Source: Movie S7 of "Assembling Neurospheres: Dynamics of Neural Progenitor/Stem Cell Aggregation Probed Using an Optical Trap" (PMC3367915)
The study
The authors culture neural progenitor/stem cells from adult rat hippocampus as neurospheres (floating spheroid clusters), break some into single cells, and use an optical trap (a focused 1064 nm laser) to bring a cell close to other cells or neurospheres. They ask whether and how contacts form, through surface membranes or through filopodia.

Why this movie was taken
It is part of the test of the actin cytoskeleton. Cells were treated with 0.1 µM Cytochalasin-D, an inhibitor of actin polymerization. One single cell starts at the trap focus, marked by a white X, and is brought to a neurosphere; the trap is later moved away. The X is at the same place in the first and last frames, so relative movement can appear as cells shifting in the view. Transmitted-light imaging through a 100X objective, no fluorescent marker, single panel. Real time; the printed clock runs from 0.00 to 23.92 s, about 0.08 s per frame. Scale bar 10 µm.

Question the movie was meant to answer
After Cytochalasin-D treatment, how does a single cell interact with a neurosphere, and does it follow the trap or not?

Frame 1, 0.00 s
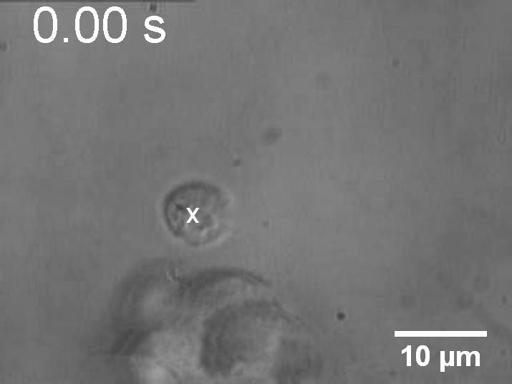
A single progenitor from adult rat hippocampus sits in the optical trap, with a neurosphere of the same cell type just beside it. In culture, such cells divide and stick together into floating spheroids. Adhesion molecules in their membranes, probably cadherins and integrins among them, hold neighbours together. Actin normally supports this by stiffening the cortex under the membrane, anchoring adhesion sites and filling filopodia, the thin protrusions that can reach a neighbour before the cell bodies touch. Cytochalasin-D caps the growing ends of actin filaments, so new filopodia should be hard to build and adhesions hard to reinforce. The trap tests what remains: it can bring membranes together, then pull with a weak force to ask whether a bond has formed.

At this moment the two partners still appear separate. The single cell is rounded, about 7 µm across, with granular contents, and is held near the X. A gap of roughly 2 µm separates it from the nearest neurosphere cells, which bulge as rounded, partly out-of-focus bodies. No filopodium is seen bridging the gap, which fits actin inhibition, although an unlabelled thread or one outside the focal plane could be missed. The cell's smooth outline also fits the treatment, but suspended cells are commonly round without any drug.

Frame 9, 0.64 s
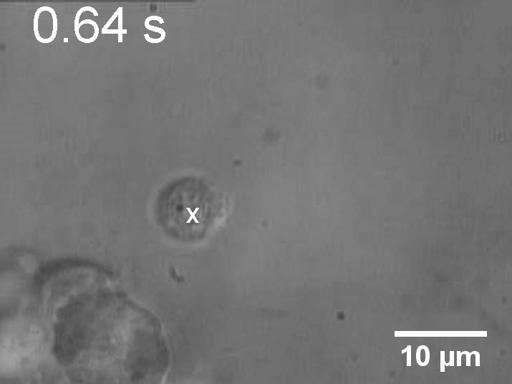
The single cell is not yet bound to the neurosphere: the two separate freely, and the trap keeps hold of the cell. The neurosphere is carried sideways about 16 µm in 0.64 s, at roughly 35 µm/s at first and half that later, far too fast for crawling, so this is almost certainly the stage moving. The gap widens from about 2 to 6 µm with no visible bridge.

The cell shifts only about 1 µm in the direction of neurosphere travel, nearly all of it during the fast first half, as expected if fluid drag, probably a few piconewtons, pushes it slightly off the trap centre. The offset then stays steady although the slower stage should halve the drag. A membrane tether that tightens as the gap grows could do this, but so could the cell turning in the trap, and no tether is seen.

The neurosphere's cells travel as one unit, so their existing adhesions survive this brief motion despite Cytochalasin-D. A bright bulge now shows on the single cell's far side; it could be a bleb over a weakened cortex, or simply the cell turning in the trap.

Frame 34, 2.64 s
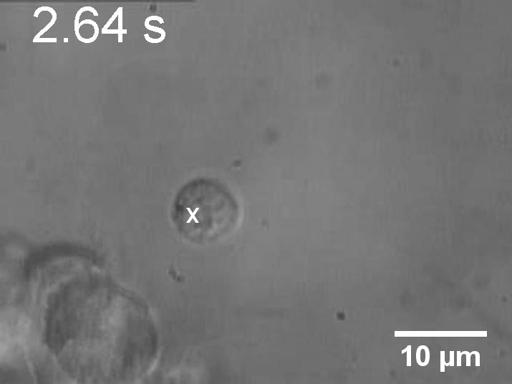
The single cell is still free, and it settles into a new position in the trap without being pulled back toward the neurosphere. It moves about 2 µm away from the neurosphere in two steps. Roughly half comes in the first half second, when the stage has almost stopped, as expected if the loss of fluid drag lets the trap draw the cell back. A taut membrane tether would pull the opposite way, so load-bearing attachment is now less likely.

The second step comes between about 1.8 and 2.2 s, with the stage nearly still, and leaves the cell's centre about 1.5 µm from the X, so drag release does not explain it. The pattern of its granules changes during this step and its far-side bulge has faded into a round outline. The cell is probably rolling until its densest part sits in the focus. That favours turning over a bleb: in other cells, blebs retract over tens of seconds using actin and myosin, which Cytochalasin-D should hinder.

The neurosphere stays intact. It then shifts more than 1 µm in the last 0.3 s, probably as the stage restarts, leaving a gap of about 7 µm with no visible filopodium.

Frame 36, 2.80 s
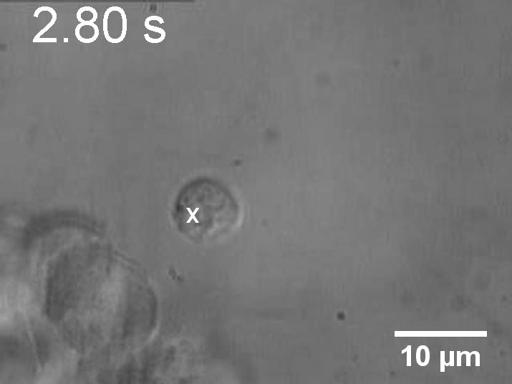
The neurosphere is being brought back toward the single cell, and the two are still not in contact. The neurosphere advances about 3.5 µm in 0.16 s, at roughly 20 µm/s, and the gap narrows from about 7 to 5 µm because it approaches at an angle. This confirms that the stage had restarted. The neurosphere is being carried toward the cell, as neither crawling nor contraction could move tissue this fast, and no filopodium or tether is seen spanning the gap.

The single cell stays within about 0.2 µm of its position, so the trap still holds it. Fluid drag at this speed, about a piconewton, might be expected to displace it more, as it did earlier; perhaps the cell is now seated more firmly in the trap, or the movement is too brief to tell. The neurosphere's cells again move together without visible rearrangement, so their established adhesions keep holding under Cytochalasin-D. Whether a new adhesion can form has not yet been tested.

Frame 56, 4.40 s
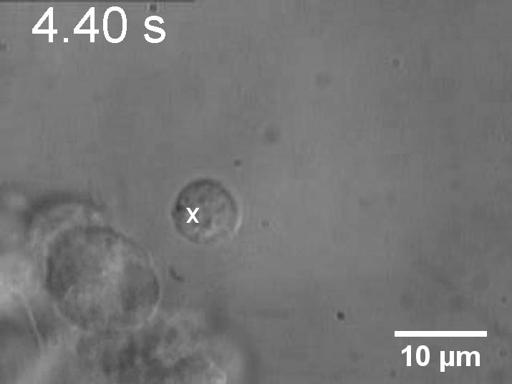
The single cell and the neurosphere now rest close together without touching, so no new adhesion has been tested yet. The neurosphere advances another 2.3 µm or so, well over half of it within the first quarter second and the rest in small steps until about 3.8 s, then stays still for about 0.6 s, as expected if the stage is being positioned and then stopped. The gap ends at about 4 µm, too wide for membrane adhesion molecules, which reach only tens of nanometres.

The single cell holds its place in the trap and is not drawn across, and no filopodium is visible between the partners. This pause says little about the drug: in other cells filopodia usually extend at about 0.1–0.2 µm/s, so even untreated cells would rarely bridge 4 µm in this time. The short dark speck beside the neurosphere stays fixed as the neurosphere moves, so it is not a protrusion. The neurosphere's cells keep their arrangement, while their softer outlines at the end probably reflect a slight change of focus.

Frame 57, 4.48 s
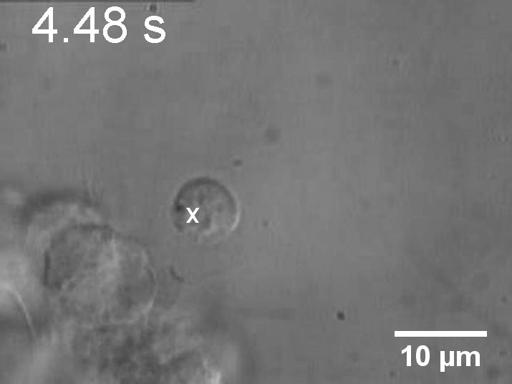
The single cell and the neurosphere remain apart, and nothing in these 0.08 s suggests that an adhesion or filopodium has formed between them. The main change is probably one of focal depth: the rounded body facing the single cell now shows a shallow notch in its outline and sharper internal borders, so it is probably two overlapping progenitors pressed together. Actin-driven reshaping of whole cells would take far longer than this, and Cytochalasin-D should slow it further.

The neurosphere's near edge shifts by about half a micrometre, but the gap stays near 4 µm. The stage may be starting to move again, or the edge may only look different at another depth. The single cell keeps its position in the trap, while part of its lower border softens, perhaps from a slight tilt or axial lag. A thin curved line within the neurosphere shifts too; it could be a cell border or a process, but it does not reach toward the trapped cell.

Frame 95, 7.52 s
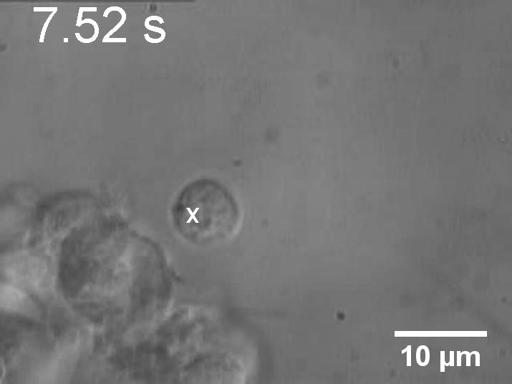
The single cell and the neurosphere are closer but still unbound. The neurosphere stays almost in place until about 6.0 s, so the earlier half-micrometre shift at 4.48 s was probably a change of depth rather than the stage restarting. It then advances about 1.7 µm, mostly in the last half second, narrowing the gap to about 3 µm. Its cells move together while the trapped cell stays put, so careful stage positioning explains this better than filopodial pulling, which should also draw in the weakly held cell.

A tuft of fine projections, faint earlier, now shows more clearly on the neurosphere's upper surface as the focal plane changes. They are probably filopodia, since the authors describe a filopodium on what appears to be this same treated neurosphere in companion Movie S8, although retraction fibres or cilia remain possible. If so, thin protrusions outlast this low Cytochalasin-D dose, whatever actin remains inside them. None visibly reaches the trapped cell. The fixed speck now only overlaps the neurosphere's edge and is not a new protrusion.

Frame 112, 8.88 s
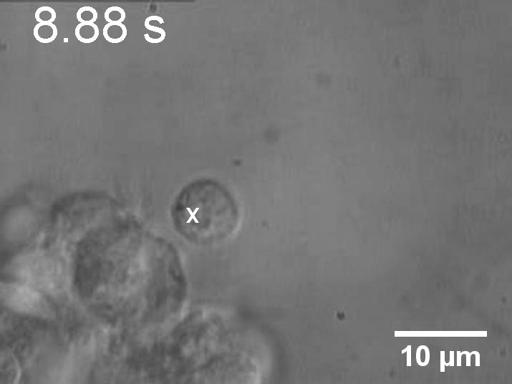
The single cell and the neurosphere are still not touching, although the gap has narrowed from about 3 to 2 µm. The neurosphere moves about 1.6 µm, roughly half of it in the first quarter second and the rest as a slow drift. Its cells shift together while the trapped cell stays still, so the stage is probably still bringing them together. At this speed, fluid drag is only a few tenths of a piconewton, so the steady trapped cell cannot exclude a very weak or slack tether, but no filopodium is seen crossing the gap.

The fine projections travel with the neurosphere, confirming that they belong to its surface. A few strands look 2–4 µm long, which would suffice to span the present gap, but they point mostly alongside the trapped cell. If these are filopodia, they are probably weakened rather than spared: companion stainings show filopodia rich in F-actin on an untreated cell (Movie S9), but no F-actin-filled filopodia on a cell given the same Cytochalasin-D dose (Movie S10). Such protrusions could keep their membrane yet lack the actin core that lets them push, pull or grip.

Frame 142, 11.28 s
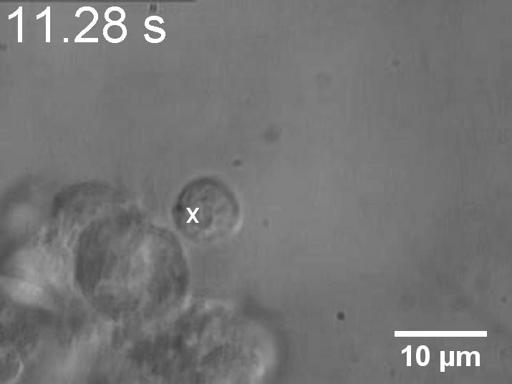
The single cell and the neurosphere spend two seconds almost motionless at close range, then come nearer, still without clear evidence of adhesion. Until 10.88 s the neurosphere drifts by little more than 0.1 µm and the trapped cell is not drawn across. The fine projections stay on the neurosphere's surface, and none is seen growing to the cell. At typical filopodial speeds, new growth would cover less than half a micrometre in this pause, so the lack of a bridge cannot be credited to Cytochalasin-D.

In the last 0.4 s the neurosphere's cells shift together by about 0.7 µm, probably with the stage, leaving a gap of roughly 1 µm or less. The trapped cell moves about 0.2 µm the same way, which could be drag or a first gentle push; both outlines stay round, so no firm pressing is evident. The facing progenitors lose their sharp internal borders and the projections fade, most likely because the focal depth changed. At this blurred edge, the movie cannot exclude slight membrane contact.

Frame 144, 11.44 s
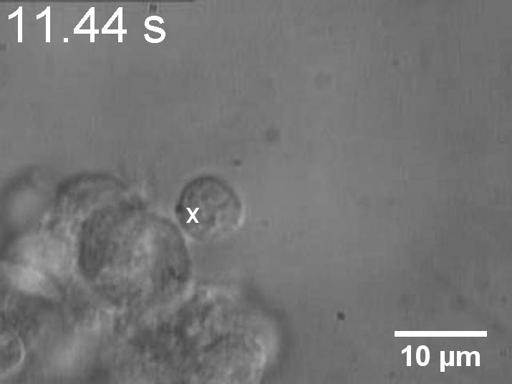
The neurosphere now probably presses its nearest progenitor against the trapped cell, the first likely membrane contact since the trial began. The neurosphere moves about 1.3 µm, two-thirds of it in the first 0.08 s, while the trapped cell is displaced about 0.4 µm and keeps edging away as the neurosphere slows. Fluid drag explains this poorly: at about 10 µm/s it would be under a piconewton, and faster stage motion at 2.80 s moved the cell less. The direction also fits a push. The cell retreats roughly along the line joining the two bodies, whereas the neurosphere travels at a clear angle to that line, and drag would have carried the cell parallel to the neurosphere. Their borders now meet or nearly meet, although slight overlap in depth could look the same.

Neither cell visibly flattens, so the pushing force is probably small. Surface adhesion molecules could now begin to bind without filopodia, but a push does not show adhesion. Only pulling the partners apart will test whether bonds form under Cytochalasin-D.

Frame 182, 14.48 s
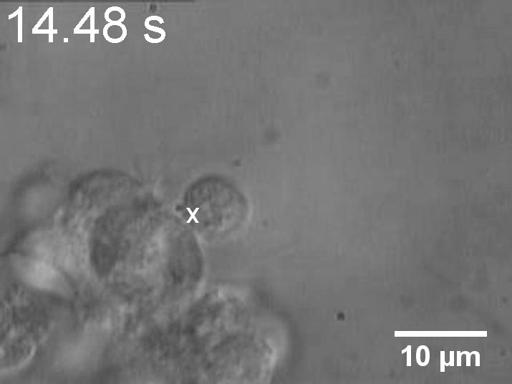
The trapped cell is now being held off its resting place by the neurosphere, which makes physical contact more convincing. For about two seconds the neurosphere only creeps forward by a few tenths of a micrometre, and the cell does not fall back to where it sat before the 11.44 s push. Between 13.44 and 14.00 s the neurosphere moves about 1 µm and the cell about 0.7 µm with it. Both then nearly stop, and the cell stays displaced. Fluid drag would vanish at rest and let the trap pull it back, so sustained pressing, or perhaps early adhesion, fits better.

The cell stays round and probably slides slightly along the facing progenitor. Its softer outline suggests tilting or movement out of focus. The dark dot at the contact stays fixed as both bodies move, so it is not a filopodium. Seconds of contact could let surface adhesion molecules bind despite Cytochalasin-D, but separation has not yet been tested.

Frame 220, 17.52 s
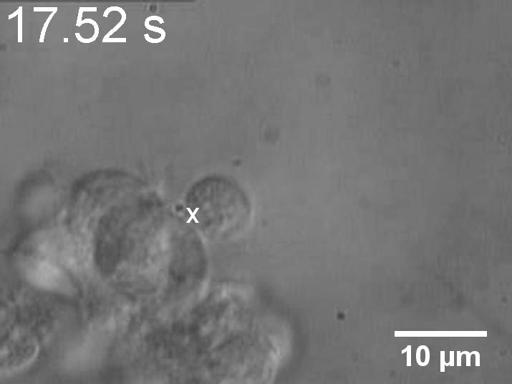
The trapped cell and the neurosphere are now held in steady contact, giving surface molecules time to bind. The neurosphere creeps about 0.4 µm, mostly in the first second, and the cell shifts about 0.3 µm the same way. Both then stay almost still for some two seconds, with the cell still displaced from where it sat before the push. This strengthens the case for sustained pressing over drag, but adhesion would look the same until the two are pulled apart.

The cell stays round and its contact with the facing progenitor does not visibly widen, so there is no sign of spreading or engulfment. In micropipette experiments on other cells, cadherins form their first bonds within seconds, and binding over the first 40 s does not depend on their link to the cytoskeleton [PMC4806357]; actin-dependent strengthening usually takes longer. Six seconds is therefore too short to attribute the small contact to Cytochalasin-D.

The fine projections remain on the neurosphere's upper surface, and none visibly links to the cell. The facing progenitor's lower border sharpens late, probably through a slight focus change.

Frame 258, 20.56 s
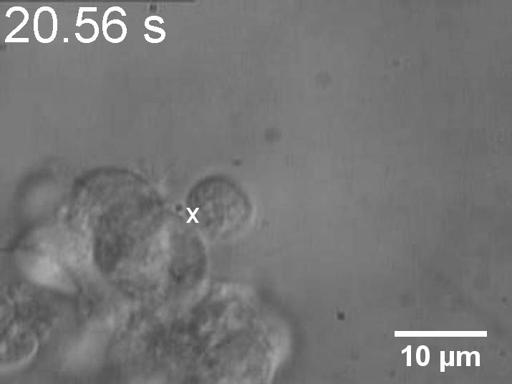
The trapped cell and the neurosphere simply stay in contact, now for about nine seconds since the 11.44 s push, and neither moves more than about 0.2 µm. A free cell this size would typically wander about half a micrometre in three seconds by thermal motion, so something confines this one. The marked trap focus now lies near the cell's neurosphere-facing edge, about 3 µm from its centre. If the trap is still there, it probably draws the cell against the neurosphere, and that pressing alone could hold it still without any adhesion.

First bonds between surface molecules may be forming, but the facing membranes do not visibly flatten or widen their contact. Such reshaping usually needs actin and longer than this, so its absence says little about Cytochalasin-D. The projections persist without visibly growing toward the cell; the sharper neurosphere outline at the end probably reflects focus. Separation remains the decisive test.

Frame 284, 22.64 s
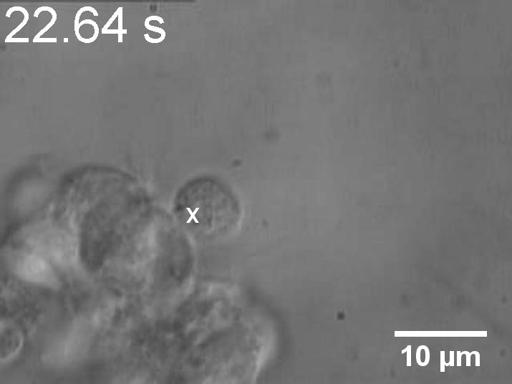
The neurosphere has started to withdraw and the single cell goes with it, the first sign of co-movement in the withdrawal direction, though not yet proof of adhesion. Both stay almost still until 22.32 s. In the last 0.32 s the neurosphere then retreats about 1.2 µm, at 3–4 µm/s, so this is probably the stage. The cell moves a nearly equal distance and its contact with the facing progenitor does not visibly open.

Two forces could act together. Bonds between surface molecules, formed during eleven seconds of contact, could be towing the cell. Equally, the trap could be drawing it back as the neurosphere stops pressing: its centre is now just under 2 µm from the marked focus instead of 3 µm, not yet as close as the 1.5 µm at which it rested before the push. Fluid drag, at a few tenths of a piconewton, is probably minor.

No filopodium or membrane tether is visible, and the cell does not stretch. Adhesion despite Cytochalasin-D would be convincing if the neurosphere carried the cell past the trap focus.

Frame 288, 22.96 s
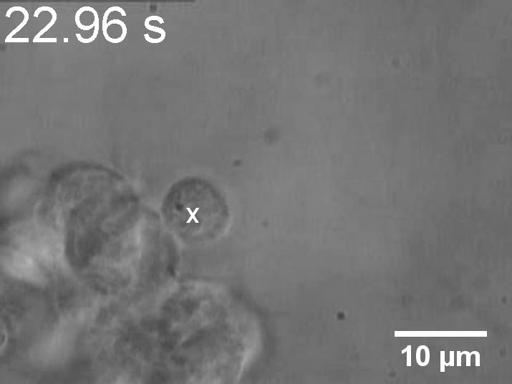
The neurosphere keeps withdrawing and the single cell follows, which makes adhesion more likely though still unproven. The neurosphere retreats about 1.6 µm in 0.32 s and the cell about 1.3 µm. Both pause together midway, then move fastest in the last 0.08 s. A trap acting alone could have drawn the cell on during the pause, so contact with the facing progenitor probably limits it.

The cell's centre is now within 1 µm of the marked focus, roughly 1 µm closer to the neurosphere than its resting place before the push. At 0.64 s, drag from much faster motion moved it only about 1 µm, so drag explains this poorly. Towing by surface bonds fits better, unless the cell has reseated in the trap.

The slight lag could reflect a little give or sliding at the contact. No clear gap, filopodium or stretched tether appears, consistent with direct membrane adhesion despite Cytochalasin-D. The cell has still not clearly been carried past the focus.

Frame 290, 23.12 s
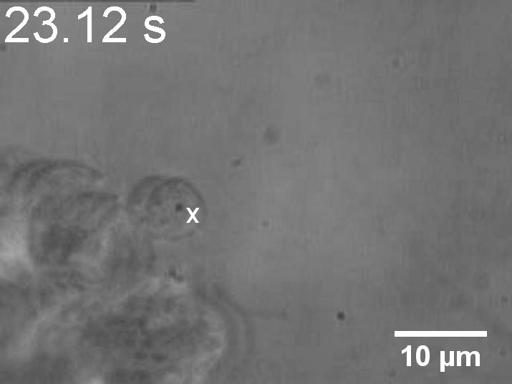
The neurosphere now carries the single cell past the trap focus, the strongest sign so far that the two adhere. The neurosphere retreats about 4 µm in 0.16 s, mostly in the last 0.08 s, and the cell keeps nearly the same pace. The cell's centre has moved from within 1 µm of the focus to about 3 µm beyond it on the neurosphere side. A working trap would pull it back, so bonds between surface molecules are probably towing it.

Fluid drag is not excluded: at nearly 40 µm/s it would reach 2–3 piconewtons, but drag from the fast motion at 0.64 s shifted the cell only about 1 µm. A resisting cell at rest would settle this.

The cell's doubled outline is motion blur, not a bleb or stretching, and the blur could also hide a small opening at the contact. No filopodium or tether is visible between the partners, fitting direct membrane adhesion despite Cytochalasin-D.

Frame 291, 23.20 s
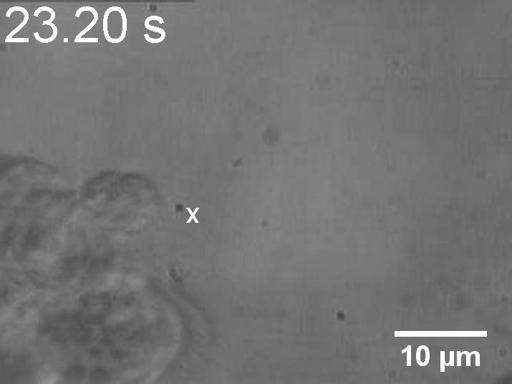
The single cell has been pulled out of the trap and leaves with the neurosphere, the result expected if the two adhere. Both move about 5 µm in 0.08 s, roughly 60 µm/s and the fastest stage motion so far. The cell's centre is now about 8 µm from the marked focus, which lies wholly outside the cell. At that distance the trap should exert little force.

The facing progenitor and the cell keep their spacing, with no visible gap opening. Surface bonds formed during some eleven seconds of contact therefore probably outlasted the trap's pull, despite Cytochalasin-D. Drag could now reach about 4 pN, perhaps enough to help the cell escape.

Co-movement from here is weaker evidence than before: once free of the trap, even an unattached cell would be carried with the surrounding fluid. The stronger evidence is that the pair stayed together while the trap could still resist. No filopodium or tether is seen, and the cell's uneven upper outline is probably motion blur rather than blebbing.

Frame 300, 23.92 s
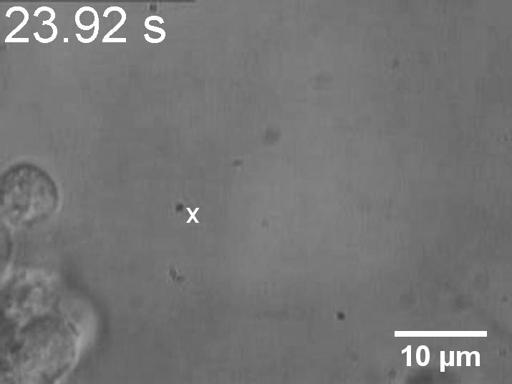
The single cell stays with the neurosphere and does not return to the trap, so the pair most likely adhered despite Cytochalasin-D. Both travel about 10 µm together, mostly in the first quarter second, then stop by 23.52 s and remain still. The cell ends about 18 µm from the marked focus, where the trap should exert almost no pull. This final stillness adds little proof, because the surrounding fluid also stops and a free cell would drift only about 0.2 µm in 0.4 s.

At rest, the cell is round and smooth, confirming that its uneven outline at 23.20 s was motion blur. Its border appears to meet a neighbouring progenitor directly, with no visible filopodium or stretched tether.

Surface adhesion molecules could therefore have bound within seconds without newly built filopodia. The movie does not identify these molecules, show how completely actin was inhibited, or test whether the bond would strengthen over minutes.

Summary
Neural progenitors build neurospheres by adhering through surface molecules, probably cadherins and integrins among them. Actin normally supports filopodia and strengthens these bonds, and Cytochalasin-D blocks filament growth. Here the trap holds a single round progenitor while the neurosphere moves, probably with the stage. By 0.64 s the neurosphere travels about 16 µm and the cell stays trapped, so the two are not yet bound. The neurosphere returns from about 2.6 s and pauses at about 4 µm by 4.40 s, then approaches in small steps with no filopodium seen bridging the gap. At 11.44 s it probably touches and pushes the cell, which then remains displaced from its resting place. Contact lasts about eleven seconds without visible flattening or spreading. When the neurosphere withdraws from about 22.3 s, the cell goes with it, passes the trap focus at 23.12 s and lies wholly outside it at 23.20 s. From 23.52 to 23.92 s the pair rests together, about 18 µm from the focus.

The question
After contact, the treated cell follows the neurosphere rather than the trap, most likely because direct membrane adhesion formed without a visible filopodium. The movie answers the "follow" part clearly: the cell stays trapped before contact (0.64 s) but leaves with the neurosphere afterwards (22.64–23.20 s) and does not return (23.92 s). Drag may have helped at the end, when the stage reached about 60 µm/s, but the towing began at under 10 µm/s. Companion movies strengthen the case. In Movie S8 what appears to be the same neurosphere carries a round cell in the same place, and that cell holds its position on the facing progenitor to within about 0.2 µm over some eight seconds of rest and stage motion. A second treated cell there, which the authors report touching only a filopodium for about 8 s, stays in the trap as the neurosphere leaves at up to about 25 µm/s. In Movie S4 an untreated cell adheres to a neurosphere by membrane contact and leaves the trap in the same way. The drug therefore seems to spare membrane adhesion but not filopodial adhesion, although single examples cannot give frequencies, bond strength or the degree of actin inhibition. Slight membrane contact and thin tethers can escape unlabelled imaging.

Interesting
First, the cell leaves with the neurosphere after only about eleven seconds of contact, with no visible contact growth or tether. Initial adhesion may need little new actin assembly. In other cells, cadherin binding in the first 40 s is independent of the cytoskeleton [PMC4806357], and the authors found no adhesion between EGTA-treated cells (Movie S6), which fits a calcium-dependent cadherin here. I am fairly confident of adhesion, less of the molecule. Blocking N-cadherin or integrins, varying contact time and measuring detachment force in treated and untreated cells would test it.

Second, fine projections persist on the neurosphere's surface (clearest from 7.52 s). They are probably filopodia, yet the authors' staining finds no F-actin in the filopodia of a treated cell (Movie S10), unlike an untreated one (Movie S9). They may be membrane protrusions without an actin core, which could explain why the filopodial contact in Movie S8 failed to hold. Their presence is fairly certain, their make-up is not. Staining membrane, F-actin and ciliary tubulin together on treated neurospheres would distinguish these.

Third, the free cell appears to turn and settle about 1.5 µm off the marked focus (0.64–2.64 s). An off-centre dense region, perhaps the nucleus, could orient it and select which membrane meets the neurosphere. I have low confidence, because the marker may be imprecise. Labelling nuclei and repeating trapping would test it.

